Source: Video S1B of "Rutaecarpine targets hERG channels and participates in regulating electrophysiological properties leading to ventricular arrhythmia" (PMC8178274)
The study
The authors test whether rutaecarpine (Rut), a plant alkaloid, affects hERG potassium channels in cultured cells and the electrical activity of the guinea pig heart. Animals were dosed with Rut (25 mg/kg/d) for 2 weeks or served as controls.

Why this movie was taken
It belongs to the optical mapping experiments on the dynamics of pacing-induced ventricular fibrillation. An isolated, perfused heart was stained with the voltage-sensitive dye RH237, given blebbistatin to suppress motion, and imaged with a CMOS camera at 2000 frames per second. The single panel shows the heart in false colour on black. Colours represent the processed dye signal, which follows membrane voltage; no colour key is given, and whether this is a voltage or a phase map is not stated. Videos S1A and S1B form a pair; S1B is probably the Rut-treated heart, but the caption does not say so. Orientation, scale, playback speed and clock are not given.

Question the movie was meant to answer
How does electrical activity spread over the heart surface and change over time?

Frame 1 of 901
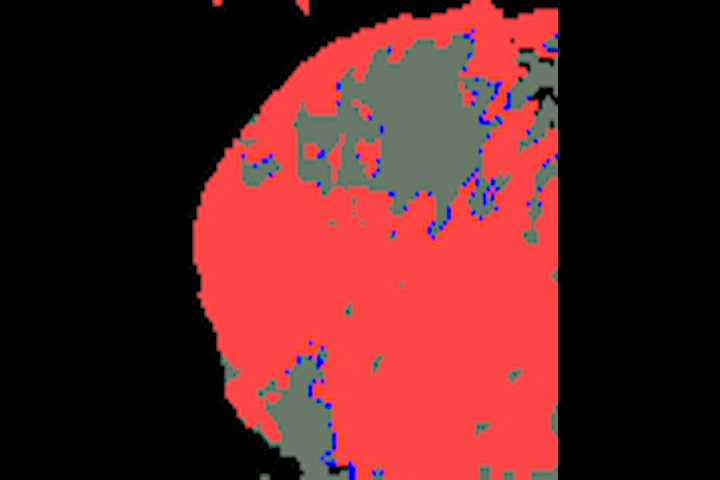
This is the surface of an isolated, perfused guinea pig heart, a sheet of ventricular myocytes joined by gap junctions. Normally sodium current fires each cell and local current through the junctions excites its neighbours, so one wave crosses the ventricles. Calcium current then sustains the plateau, and potassium currents, including the hERG-type current IKr, repolarise the cells and end their refractory period. RH237 in the membranes reports this voltage, while blebbistatin uncouples it from contraction. The experiment asks how waves travel in fibrillation induced by rapid pacing, when wavefronts meet tissue that has not recovered, break and re-enter. If rutaecarpine alters IKr, it could change refractoriness and so how many waves the surface can hold, though this heart's treatment is not confirmed.

The map divides the myocardium in two: most of the surface shares one flat value, while one large region, a smaller one near the opposite edge and scattered islands share another. Without a key, I cannot say which is depolarised. Real voltage should grade from cell to cell, so two flat values suggest that the signal processing is only starting, as in the companion movie, which opens the same way. A third class appears only as scattered points along parts of the borders, more likely marking where the two classes meet than a wavefront. One frame shows neither direction nor re-entry.

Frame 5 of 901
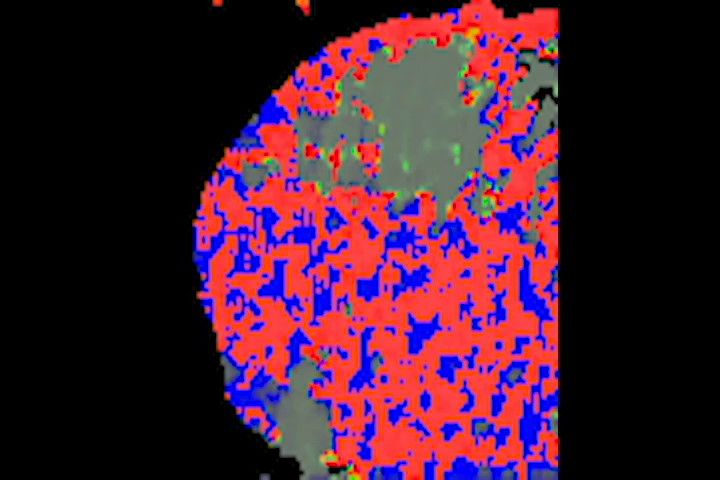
The ventricular surface shows no wave travelling across it here. Almost all the coded myocardium changes in a single step into a fine patchwork of two signal classes, with no front sweeping from one side to the other. Real excitation has to pass from cell to cell, and gap junctions smooth voltage between neighbours, so thousands of tiny patches are unlikely to fire independently at once. More probably much of this myocardium sits near one voltage or phase, and small dye-signal noise tips individual sites across a class boundary. The companion movie opens with the same step, so the start of the processing is the likely trigger. That could fit a quiet interval between activations, but it is not evidence of fibrillation wavelets.

The large region and the smaller one opposite keep their outlines, gaining only a few flecks and slight gradations, mostly along their edges. They stay out of the patchwork, so they probably sit at a different point in the electrical cycle, though weak signal there is also possible. Nothing moves along their borders, which therefore do not behave as wavefronts.

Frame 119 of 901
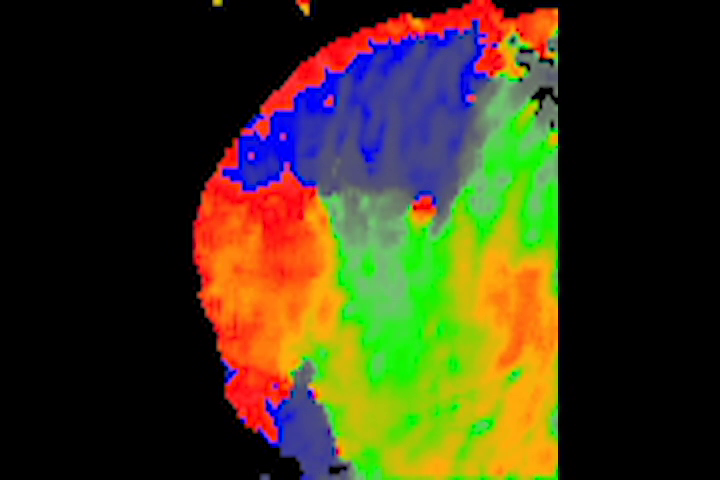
The ventricular myocardium is now moving through an ordered electrical cycle, with neighbouring territories out of step. The large region was already ahead and edges on by only about a tenth of a cycle. From its border the change spreads down the middle of the ventricle as a tongue, one patch partway down starting slightly early, and the upper tongue advances by nearly two thirds of a cycle. The change then spreads outward: the far-side tissue gains about a quarter, and the lateral lobe starts only near the end. Such graded, continuous progression suits coupled cells, and the classes repeat in the same order, so this is probably a phase map. I cannot tell whether the spreading change is depolarisation or recovery; if recovery, IKr would help set the lag.

The large region grades through several classes and so carries signal, whereas the small region hardly moves. The vanished patchwork was probably noise where the cycle wraps round.

Nearly every phase now converges at the large region's corner beside the lateral lobe, a candidate phase singularity where a wave could pivot. No completed rotation is visible yet.

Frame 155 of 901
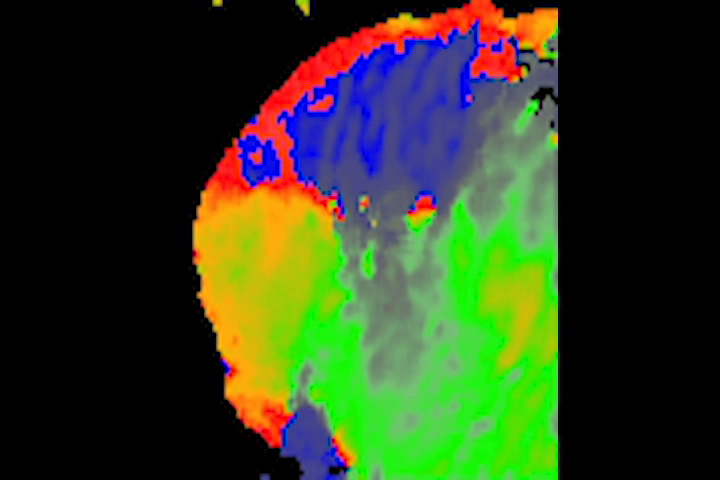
The ventricular myocytes keep moving through the same electrical cycle, mostly in parallel. The central tongue enters later classes, reaching further down the ventricle and merging with the large region at its base, while the lateral lobe and the far-side myocardium advance but stay behind. Because all these territories change together and gradually, the tongue's "spread" in my last note may be partly apparent, the result of staggered timing rather than cell-to-cell conduction. The change looks leisurely, but only about a dozen distinct images pass here, some 6 ms if each is one frame of the 2000-per-second camera. That is fast enough for conduction with a depth-blurred upstroke, so depolarisation and recovery both remain possible and a role for IKr is a guess.

The large region barely advances inside, although its lateral end crosses into the next cycle and leaves a detached island. Phases still converge beside the lobe, now with speckling. Around that corner, successive phases shift from tongue to lobe and from lobe toward the large region, as a pivoting wave would do, but the turn is only partial, so re-entry remains unproven.

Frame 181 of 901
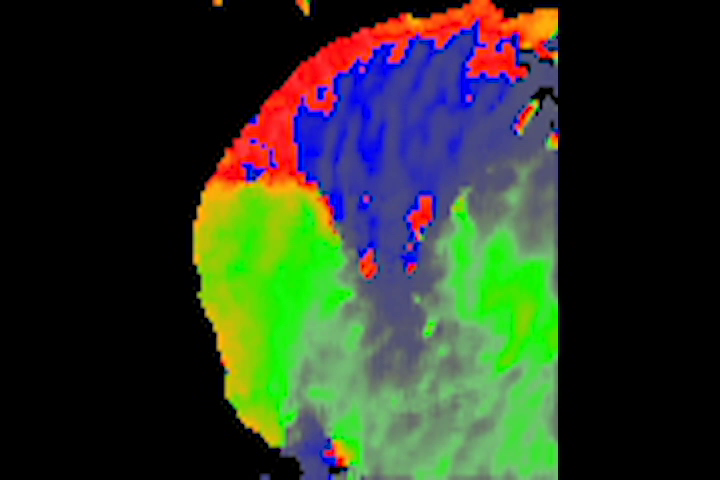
Most of the ventricular myocardium keeps moving through its electrical cycle in the same order. The tongue nearly matches the large region, the lateral lobe follows with its inner side ahead of its outer edge, and the far-side myocardium still lags.

Several small islands in and beside the tongue pass through the classes backwards, then partly join the surrounding state. My statement that the classes always repeat in one order therefore fails locally. Myocytes are unlikely to run an action potential in reverse, so phase is probably poorly defined there, perhaps because the voltage signal is weak.

Where the lobe meets the small region, another point of converging phases slides to the tissue edge and is lost, which shows that convergence alone need not sustain re-entry. The one at the lobe's base persists, shifted slightly along the lobe. Around it the lobe advances, but the large region and rim hardly change, so the border sharpens instead of turning. This weakens the case for a pivoting wave.

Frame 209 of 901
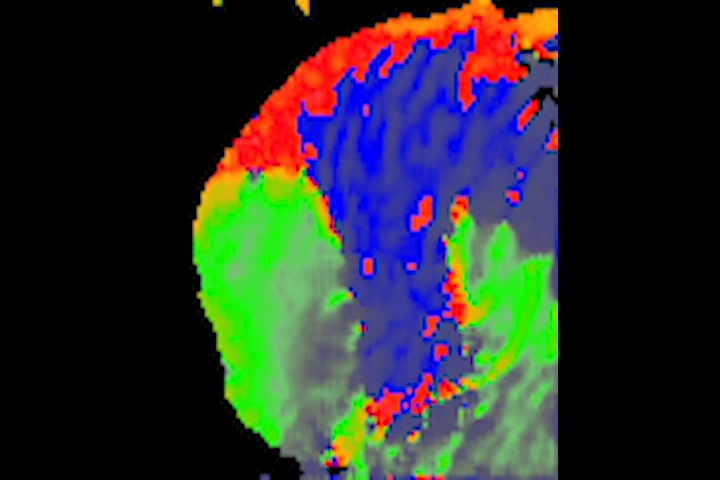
The ventricular myocardium keeps advancing, but the tongue and the lagging far-side tissue are now splitting along their shared border. The tongue reaches the large region's phase and the lobe's inner side continues toward it. Along the tongue's far-side and lower edge, though, small islands run backwards through the classes, then multiply and join into a broken belt. Tissue that graded smoothly between neighbours now bridges them by the opposite way round the cycle.

This is probably a phase slip. Once two territories differ by nearly half a cycle, cells between them, or blurred pixels mixing both signals, have weak voltage swings and ill-defined phase. Slow conduction or block along that border could produce it, and an unexcitable line can serve as a pivot for re-entry. The belt's ends are new candidate singularities, but no wave circulates around them.

The backward islands in my last note may therefore reflect mismatch between neighbouring territories as well as weak signal. The convergence at the lobe's base still stays in place without turning.

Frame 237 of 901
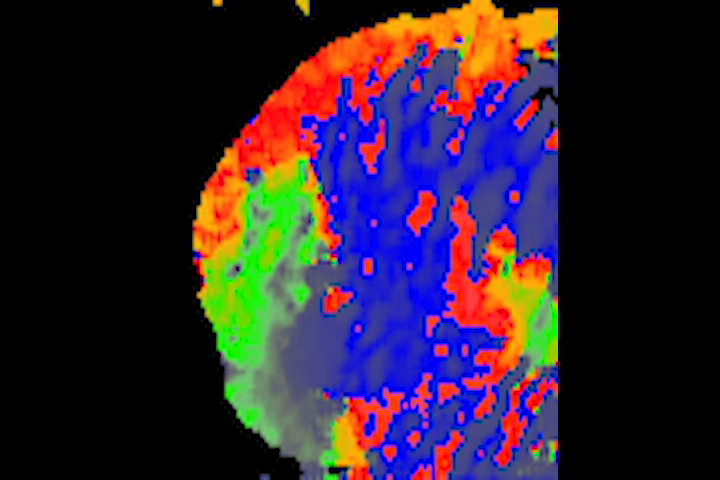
The lagging myocardium is being drawn into the tongue's phase from two opposite directions. The lobe's inner side keeps advancing through the normal order and joins the tongue. The far-side tissue mostly runs backwards, starting at the belt and widening outward, until it meets the tongue where one cycle ends and the next begins. Lower strands break into a patchwork of those two adjoining classes, as at frame 5, so the sharp contrast there probably hides nearly equal voltage. The rim and parts of the large region meanwhile cross further into the next cycle.

Coupled myocytes may thus be settling toward a shared state, perhaps recovery between activations, with weak signals making phase unreliable. Because the belt widens into the lagging tissue, my suggestion of a line of block there now looks less likely.

At the lobe's base, the mid-cycle sector is squeezed from both sides, advancing inward and reversing along the outer edge. A rotating wave would shift both borders the same way, so re-entry again lacks support.

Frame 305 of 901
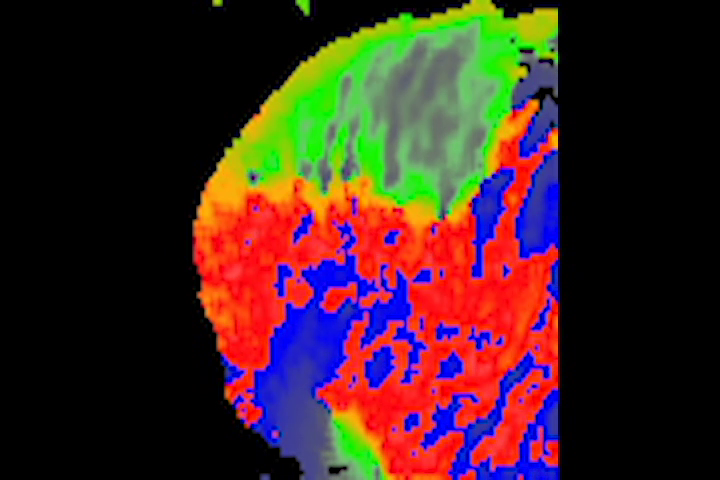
Most of the ventricular myocardium gathers near one phase, then the large region begins to pull ahead again. The lobe's outer tissue and far-side patch first run backwards to the cycle boundary, while the tongue crosses it forwards, patch by patch. This strengthens the idea of a shared state with small voltage swings, probably a quiet spell between activations.

The large region reaches mid-cycle by two opposite routes. Beginning under its upper edge, about half of it races forward through the early classes, while narrow strips between stay late and slip slightly backwards until both meet in mid-cycle. Its lower border then slows close to the region's old outline. Strips that split this way probably have voltage loops passing close to the centre used to calculate phase. The region's lead may therefore reflect signal shape as well as earlier activation or repolarisation; IKr is only one possible contributor.

The convergence at the lobe's base collapses as the sector between its borders disappears, so it was not a sustained rotor. Another persists beside the small region at the lower edge. Phases advance on some sides of it, but no turn is completed.

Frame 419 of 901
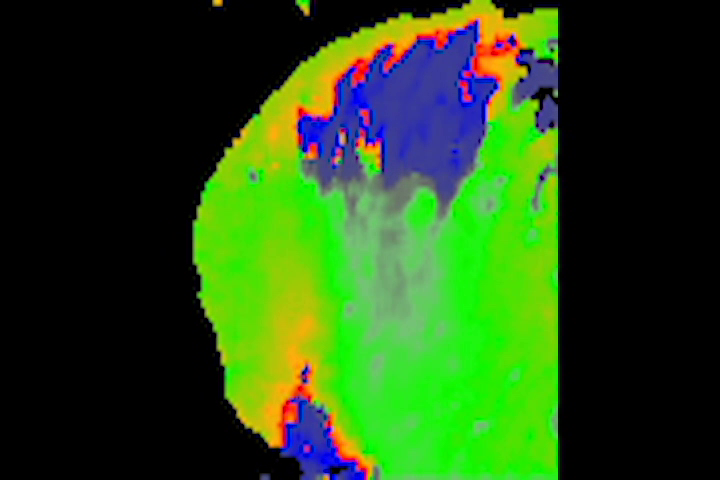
The ventricular myocardium leaves its shared near-uniform state and repeats the sequence seen around frame 119. The tongue enters mid-cycle first beside the large region, then leads down the middle of the ventricle. The lobe and far-side tissue follow together, and the strip above the small region comes last. Most of this advance falls within the middle of the interval. A similar route and order about 280 movie frames apart suggests organised, recurring activity rather than randomly wandering wavelets. The movie shows a new image only every third frame, so the cycle lasts about 93 images, or 47 ms if each is one camera frame. That is about 21 Hz, and far shorter than the refractory periods near 130 ms of rapidly paced guinea pig hearts [PMC5322976], so it suits fibrillation better than an ordinary tachycardia. Skipped camera frames would make it longer.

The large region advances, then slows in late phase. Beyond its upper border, rim tissue runs backwards, so the two now meet across the cycle boundary, another probable phase slip. That again leaves phases converging at the region's lateral corner, making a recurrent timing mismatch likelier than a rotor. The singularity I called persistent beside the small region slides to the tissue edge and is lost, with no turn completed.

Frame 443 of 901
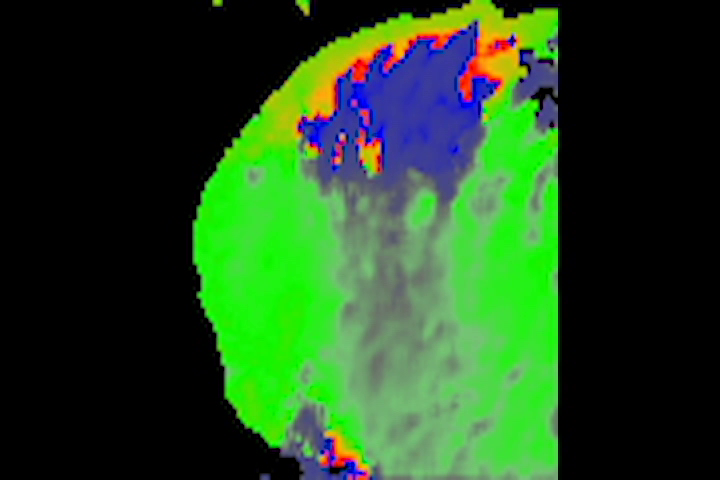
The ventricular myocardium continues the recurring sequence: the tongue leads toward late phase, now down to the lower ventricle, while the lobe and far-side tissue follow into mid-cycle. The strip above the small region catches up last. This matches the second stage of the earlier pass, around frame 155, strengthening the case for a repeated activation or recovery pattern. The broad, simultaneous progression still does not show cell-to-cell conduction.

The small region instead slips backwards as its neighbours advance. Its cycle-boundary border opens patchily at the tip, then along the lobe side, leaving an ordinary early-late gradient. Part of the old border remains on the tongue side, so phases converge there again; the loss I reported at frame 419 was temporary. Mismatched timing and weak or mixed voltage signals probably explain this better than a returning rotor. The large region's lateral-corner convergence also persists without a completed turn.

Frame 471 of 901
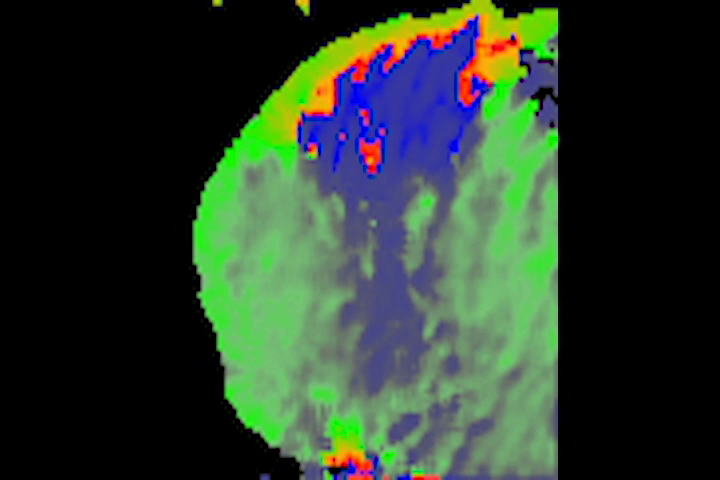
The ventricular myocardium enters the third stage of its recurring sequence. The tongue reaches late phase and joins the large region, while the lobe and far-side tissue follow through mid-cycle, with the lobe's upper and inner myocardium ahead of its outer edge. Much the same arrangement appeared around frame 181, about 290 movie frames earlier, so the regional order of timing is being kept. The tongue's late patches arise separately along its length and then coalesce, rather than growing only from the large region. This favours staggered local timing, perhaps regional differences in recovery, over a single visible wavefront.

Inside the large region, small islands ahead of their surroundings run backwards across the cycle boundary and partly rejoin it, probably because their voltage signal is weak or mixed. The small region's lobe side also slips backwards, matching its neighbours, but a pocket of different phase persists on the tongue side. Phases still converge there and at the large region's lateral corner, without a completed turn.

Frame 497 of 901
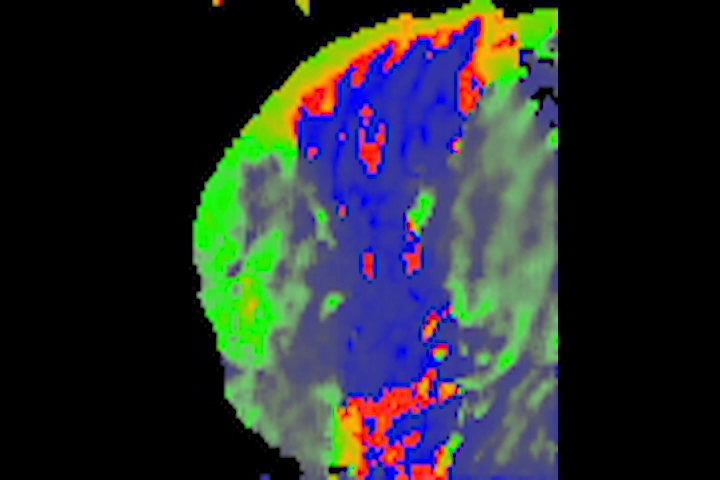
The lower ventricle beneath the tongue, beside the small region, falls out of step and slips backwards as the tongue completes late phase. The reversal starts beside the small region, crosses toward the far side and forms a continuous belt meeting the tongue at the cycle boundary. The strip above the small region, the last to reach mid-cycle, instead moves smoothly forwards. A similar belt formed around frame 209, nearly 290 movie frames earlier, so the mismatch recurs and random noise alone is an unlikely cause. Yet this tissue reached mid-cycle almost together with the lower tongue, so late activation alone does not explain why it slips. A regional difference in recovery or signal shape, or weak and mixed voltage signals, fits better.

Several islands within and along the tongue reverse separately, which argues against one wave travelling backwards. The lobe also splits: its inner myocardium advances toward the tongue while an outer patch starts to reverse. Much of the far-side tissue, by contrast, still moves forwards. Phases converge at the belt's lobe-side end, but no wave turns around it.

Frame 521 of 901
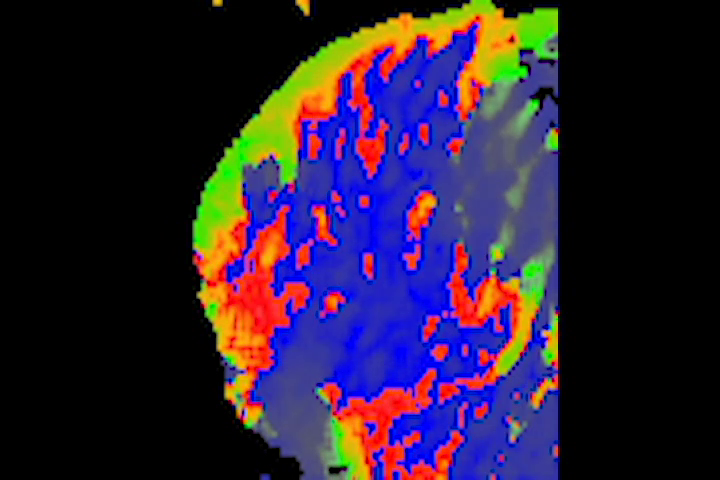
The lagging myocardium splits around the cycle as it rejoins the tongue. The lobe's inner tissue and the upper far-side tissue move forwards into late phase, while the lobe's outer tissue and a lower far-side arc slip backwards. The lobe's reversal begins in its core and spreads outward, mostly in the first half of the interval, then slows as it meets the tongue at the cycle boundary. The arc follows from its tongue side.

Neighbouring cells need not be doing opposite things electrically. If their voltage loops pass on either side of the centre used to calculate phase, a small difference in amplitude or timing would send them opposite ways to the same end state. This resembles frame 237, nearly 285 movie frames earlier, although more far-side tissue now advances, so the recurrence is not exact.

The mid-phase sector at the lobe's base is squeezed to a short bridge as new convergences form beside it. No phase pattern turns around them, so re-entry still lacks support.

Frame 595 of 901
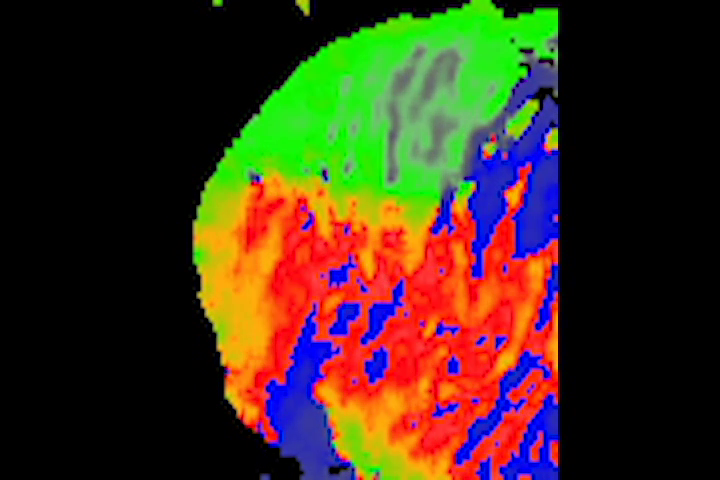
The ventricular myocardium crosses its quiet stage and begins a third pass, again led by the large region. Strips beneath the rim lengthen down through that region and merge. It then moves quickly into mid-cycle, slowing near its old lower outline, while the tongue below crosses the cycle boundary patch by patch. Frame 305 looked similar, 290 movie frames earlier, so a stable local difference in timing or signal shape is likelier than chance. Early strips along one axis might reflect stronger coupling along fibres, but fibre direction is not shown.

About a third of the large region misses the crossing: narrow strips stay late and drift backwards toward their surroundings, as at frame 305, again probably because their voltage loops pass the other side of the phase centre. That split along the same axis makes signal shape a serious alternative to a true lead in timing.

The lobe-base convergence shrinks almost to nothing, as before. The upper far-side tissue, however, stays late, leaving a sharp border beside the large region and a new convergence at its lower end. That point barely moves and nothing rotates around it, so regional mismatch still explains it better than a rotor.

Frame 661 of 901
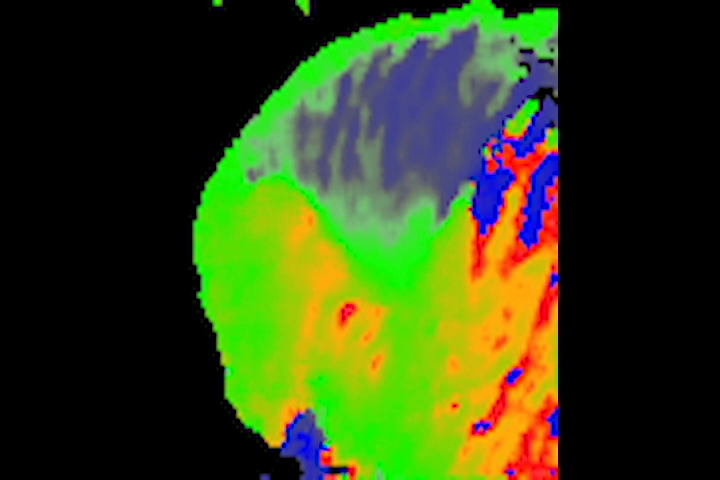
The ventricular myocardium leaves its quiet state in regional order. The large region moves into late phase as aligned strips widen and merge across it from the far side, while its rim stays mid-cycle. Below it, a mid-cycle wedge passes the region's old outline and extends down the tongue. The remaining islands in the tongue cross the cycle boundary forwards, and the small region shrinks as its neighbours do the same. The lobe's outer tissue and the lower ventricle are not simply waiting for the wedge: they reach mid-cycle themselves, leaving a lagging seam between lobe and tongue. This suggests several staggered territories.

The upper far-side tissue crosses last, in streaks. Around the convergence beside it, phase borders now shift in the same sense, from large region through tongue toward far side, so frame 595's "nothing rotates" needs softening. This is only a partial turn, and early-phase tissue is cutting through the late far-side patch, so delayed activation or recovery remains as plausible as re-entry.

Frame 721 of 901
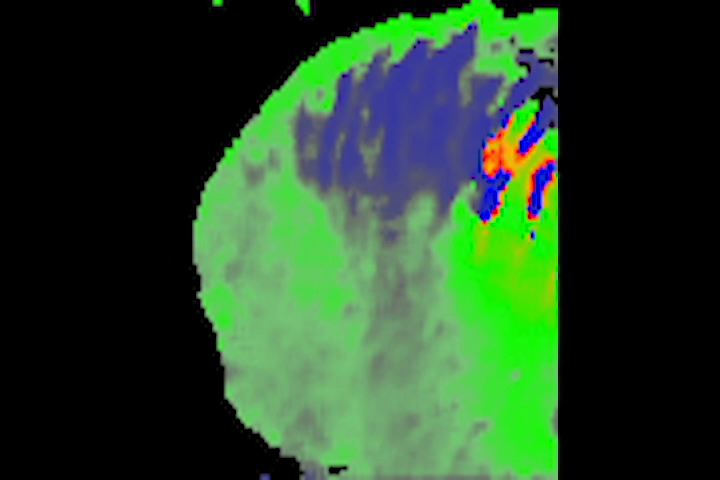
The ventricular myocardium runs through mid-cycle nearly together, closing the lagging seam between lobe and tongue. The tongue leads as a narrow wedge below the large region, then later-phase patches arise along its length, which again favours staggered local timing over one front. The lobe follows closely, the far side last. This resembles frames 155 and 443, but the strip above the small region keeps pace rather than coming last, so its lateness is not fixed.

The small region mostly slips backwards into its neighbours' phase, erasing the convergence there. Far-side islands that lagged their surroundings swing round to lead them, as expected if weak voltage loops pass close to the phase centre.

Beside the large region, the upper far-side streaks cross forwards from their lower ends upward, extending the partial turn around that convergence. The pivot barely moves and late streaks remain, so re-entry is possible, but late activation or recovery fits as well.

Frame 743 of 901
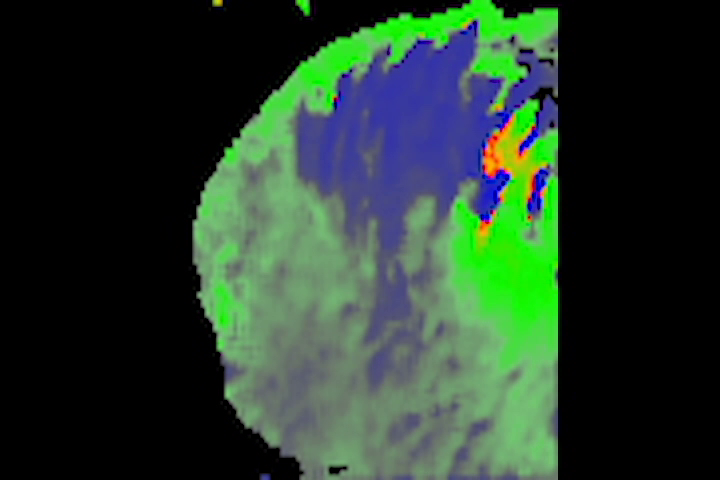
The ventricular myocardium repeats the tongue-to-late-phase step for a third time, about 280 movie frames after the last. The tongue's upper segment and a separate patch below it reach late phase mostly in the second half of the interval, and the upper one then joins the large region. Oblique streaks in the lower ventricle appear on their own, so staggered timing still fits better than one front. Within the lobe, the lower tissue now leads and the outer edge lags, whereas upper and inner tissue led at frame 471: the rhythm recurs, but local order varies.

Far-side tissue advances from the lower ventricle upward, extending the partial turn around the convergence. The late streaks there only thin, and tissue just under the nearer one slips backwards, so the turn still does not close.

A thin cycle boundary opens in pieces between the large region and its rim, as at frame 419, again probably a phase slip between mismatched territories.

